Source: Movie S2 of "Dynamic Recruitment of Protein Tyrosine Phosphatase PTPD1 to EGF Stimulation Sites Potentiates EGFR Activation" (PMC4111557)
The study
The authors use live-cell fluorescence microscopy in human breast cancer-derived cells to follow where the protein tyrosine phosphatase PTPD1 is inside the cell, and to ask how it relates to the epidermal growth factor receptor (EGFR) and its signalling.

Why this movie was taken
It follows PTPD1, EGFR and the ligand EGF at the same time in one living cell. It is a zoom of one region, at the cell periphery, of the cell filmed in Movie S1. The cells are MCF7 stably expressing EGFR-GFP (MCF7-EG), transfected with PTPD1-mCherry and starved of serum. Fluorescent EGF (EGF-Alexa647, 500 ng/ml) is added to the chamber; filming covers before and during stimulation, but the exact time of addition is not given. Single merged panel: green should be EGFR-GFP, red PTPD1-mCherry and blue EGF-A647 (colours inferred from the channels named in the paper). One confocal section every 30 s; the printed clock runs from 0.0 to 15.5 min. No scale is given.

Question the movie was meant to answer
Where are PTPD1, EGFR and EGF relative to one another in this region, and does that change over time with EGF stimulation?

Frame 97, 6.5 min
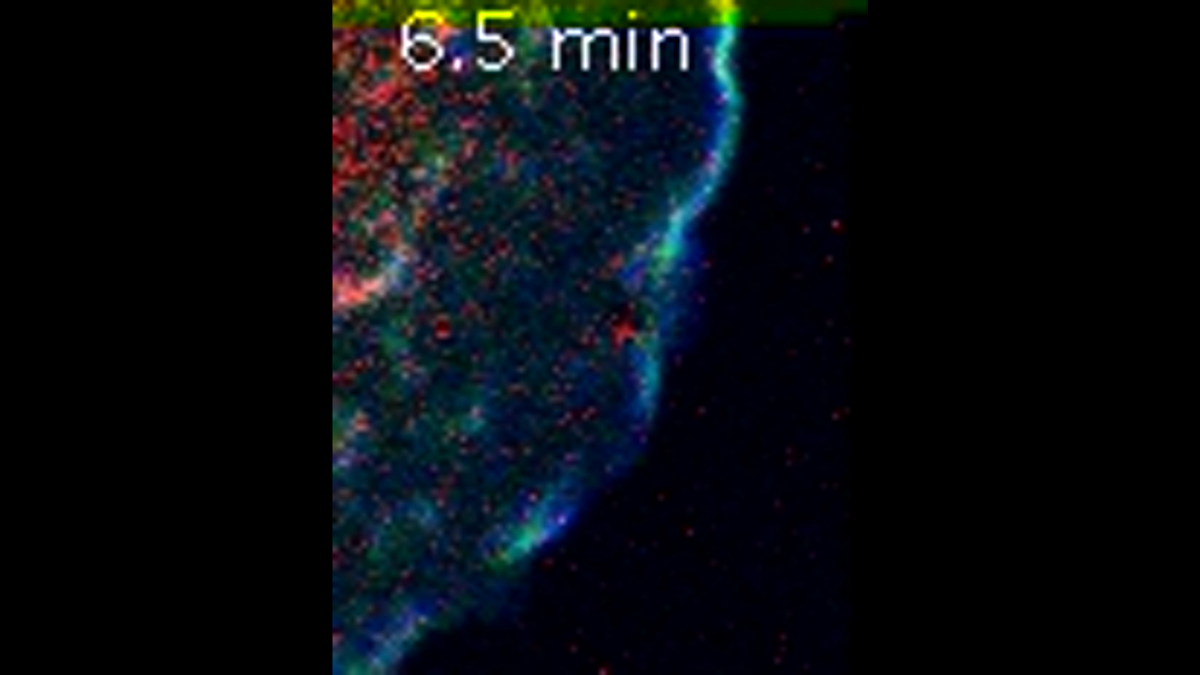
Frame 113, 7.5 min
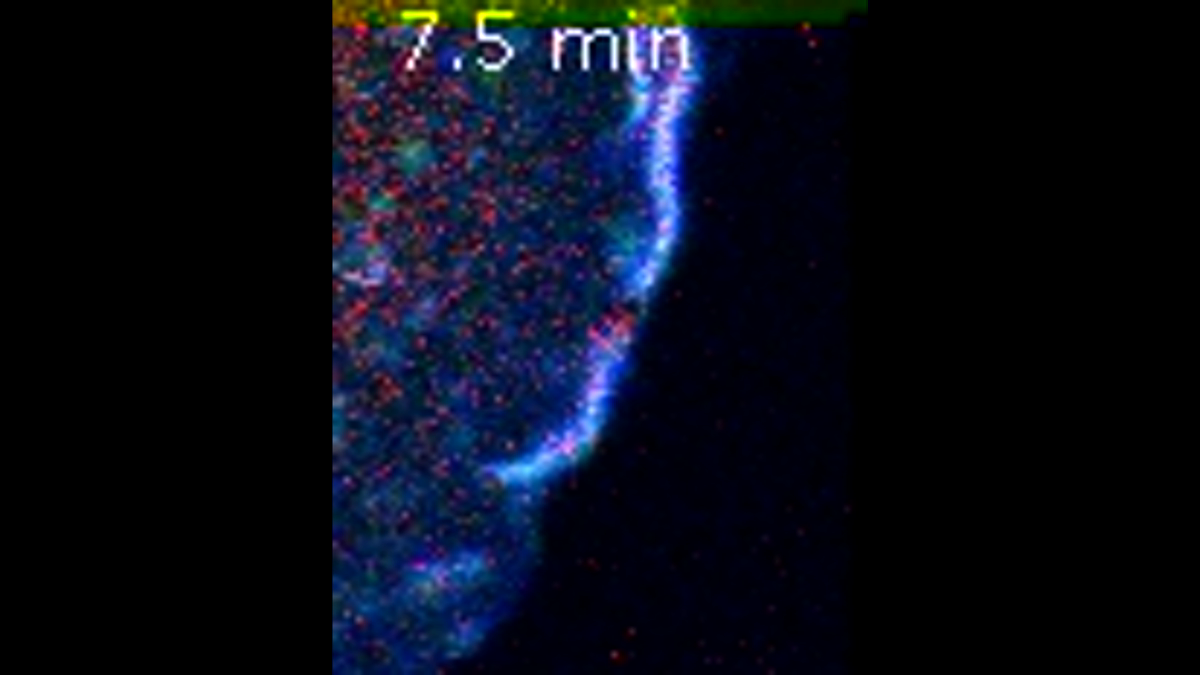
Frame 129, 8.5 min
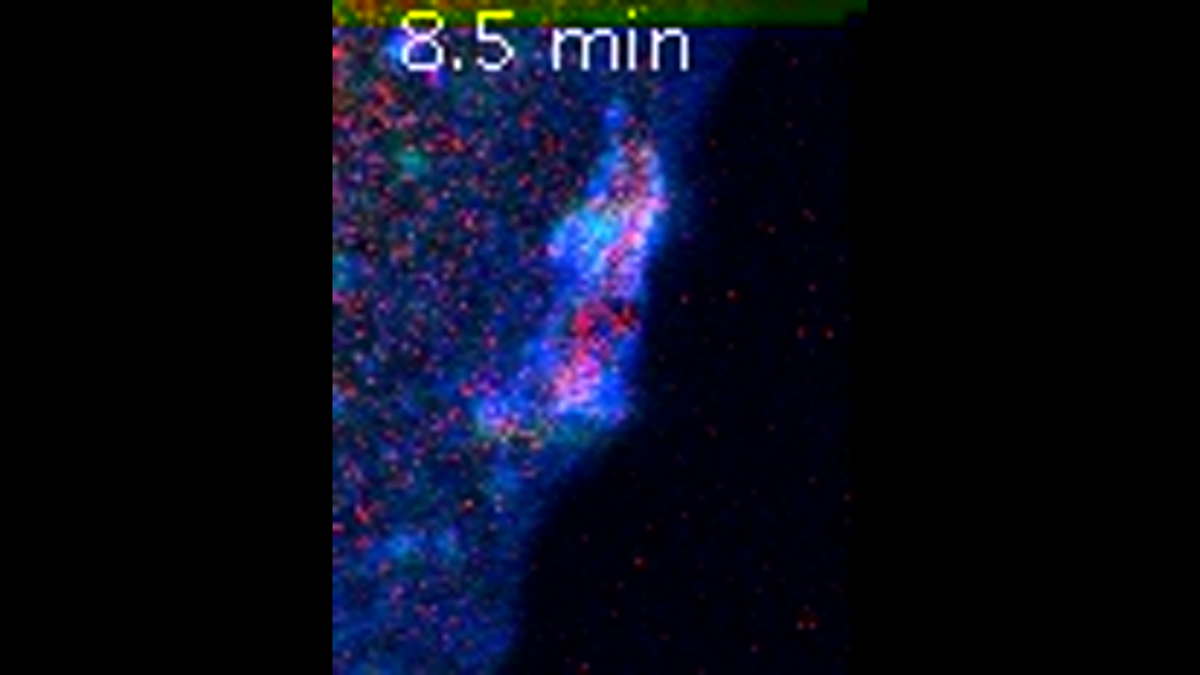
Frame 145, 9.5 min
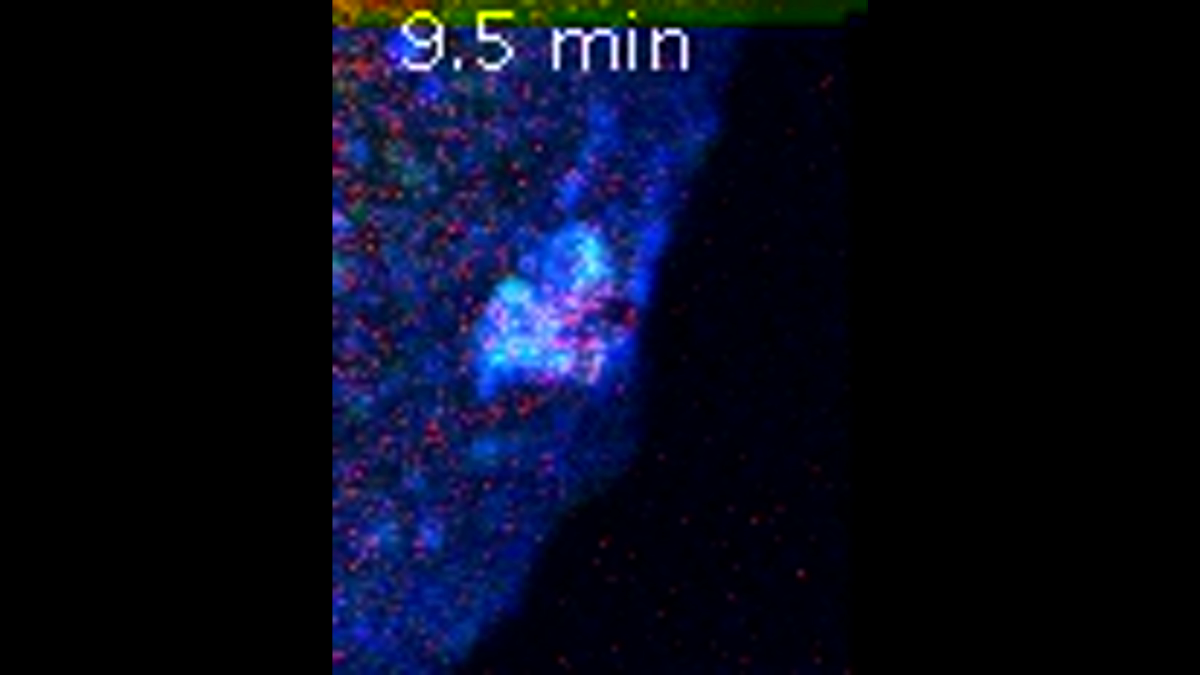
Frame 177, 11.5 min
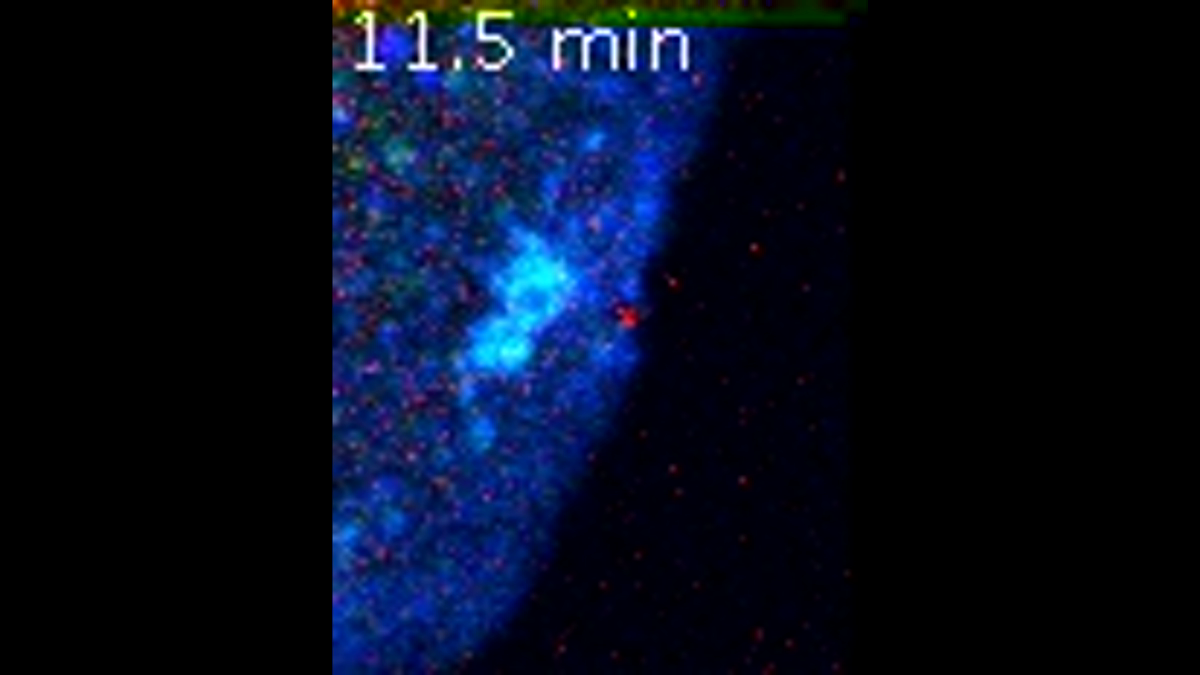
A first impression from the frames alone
PTPD1 leaves the compacting ruffle while EGFR and EGF stay and concentrate together. Seen: PTPD1 is mixed with EGFR and EGF in the ruffle at 9.0 and 9.5 min. Most of it is lost by 10.0 min, with only a remnant on the upper, outer side, and by 10.5 min the mass is almost purely receptor and ligand. Specks of PTPD1 in the cytoplasm and the marginal focus remain, so bleaching or a focus change is a poor explanation. Inference: PTPD1 is held by something that ends as the ruffle closes (F-actin, a phosphoinositide or a Src-dependent site), not by occupied receptor. If so, the phosphatase acts on receptor in a surface window and not on the internalised pool. The background gives no separation step of about one minute.

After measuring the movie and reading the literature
PTPD1 leaves ruffle as receptor and EGF remain
In one growth-factor-stimulated ruffle that folds into an internal mass, the phosphatase PTPD1 drops off within about a minute while most EGF receptor and EGF stay; the source paper already reports and plots this.

When EGF reaches this cell, a receptor-rich ruffle folds back and condenses into a compact mass inside the margin. The reader saw PTPD1 leave it while receptor and ligand stayed and concentrated. The first half holds, in one mass in one cell. The second half does not hold as stated.

The tests that would settle the cause (z-stacks, a soluble mCherry control, lipid and actin probes with PTPD1, mutants over time) cannot be run on these files. Two measurements went against the claim. Green brightness rises about 30% in all three cells of the wider movie between 9.5 and 10.5 min, just as PTPD1 is lost, so part of the falling PTPD1:EGFR ratio and all the apparent late rise in EGFR are field-wide. In the second PTPD1 cell a general test on EGFR-bright pixels showed no PTPD1 drop, although it was dominated by static structures. EGF is clipped and cannot be judged.

PTPD1 loss survives correction. Its excess over surroundings falls 86% from 9.5 to 10.5 min while corrected EGFR falls 13%. It holds for every mask tried, nearby cytoplasmic PTPD1 barely changes, and PTPD1 does not return when field brightness goes back to its earlier level at 13.5-14.0 min. Real EGFR build-up occurs earlier, from 8.0 to 9.5 min, with PTPD1 present.

The likely cause is loss of a FERM-dependent membrane tether as the ruffle closes. This is inference. It fits the need for FERM, the fall of PI(4,5)P2 on closure in other work and actin leaving one EGF mass in Movie S3. A pre-EGF ruffle also loses PTPD1, but loses EGFR too. FCCS shows PTPD1/EGFR co-diffusion, so some linkage to receptor exists. A focus change is the main rival, at 15-20%. A 'surface window' of phosphatase action is unsupported: activity was not imaged and PTPD1 knockdown lowers EGFR phosphorylation.

The paper already has this. It states that PTPD1 is no longer detected once macropinosomes form, shows this structure with arrows and a ratio plot for four structures in two cells, and proposes PIP2 binding with release at the PIP3 peak. Movie S1 is the same event, so there is no independent repeat here.

One caution: whole-cell PTPD1:EGFR in both cells falls to about 0.70 by 10.5 min and 0.6 by 15.5 min, against about 0.63 and 0.3 in the published curve. No correction for this is described, so the averaged curve overstates the selective loss, although this structure's step exceeds it.

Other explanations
1. Focus or optical change during the loss, with PTPD1 still just outside the section: 15-20%. For: field-wide green rise of ~30% exactly at 9.5-10.5 min in 3 of 3 cells, slightly lower sharpness (0.26 to 0.24), single section, PTPD1 lying outward. Against: cytoplasmic red barely changes, EGFR in the mass holds to within 13% after correction, and PTPD1 is not restored when green returns to its former level.
2. Loss of cytoplasmic volume: 5-8%. For: much PTPD1 is cytosolic; no soluble mCherry control. Against: 3.5-4.4-fold enrichment over neighbouring cytoplasm; PTPD1(dFERM) is homogeneous in EGFR-positive cells.
3. Bleaching: <2% for the fast step, since nearby cytoplasm loses ~4%. It matters over 10 min: red falls 21.6 to 11.6 in the whole cell.
4. Display clipping of dim red: <3% as sole cause; it exaggerates completeness.

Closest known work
PMC4111557 (opened; source paper) is the nearest: same structure, same loss, same proposed mechanism. Left over here: a small outward offset of the last PTPD1 and a caution about the ratio.
PMC4179697 (opened; review): PI(4,5)P2 rises in ruffles and falls on closure; no PTPD1 in the passages read.
PMC10901363 (opened, passages): PTPN21 FERM binds phosphoinositides; cites the source paper; no ruffle dynamics in the passages read.
PMC6167251 (opened, keyword search): the search words matched only its citation of the source paper.
PMC8355319, PMC8236918, PMC8590015 (abstracts only): ruffle and macropinosome dynamics, not PTPD1.

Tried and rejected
A check mask merged the mass with clock text and cell edge, with the printed clock 0.5 min early; replaced in a check. A check failed and was rerun as a check. My first report took the uncorrected constant EGFR total as proof that EGFR was packed and that focus did not matter; the field-wide green rise removes that argument. Second-cell test in Movie S1 came out negative or uninformative. The persistent marginal red focus was masked as a separate object.

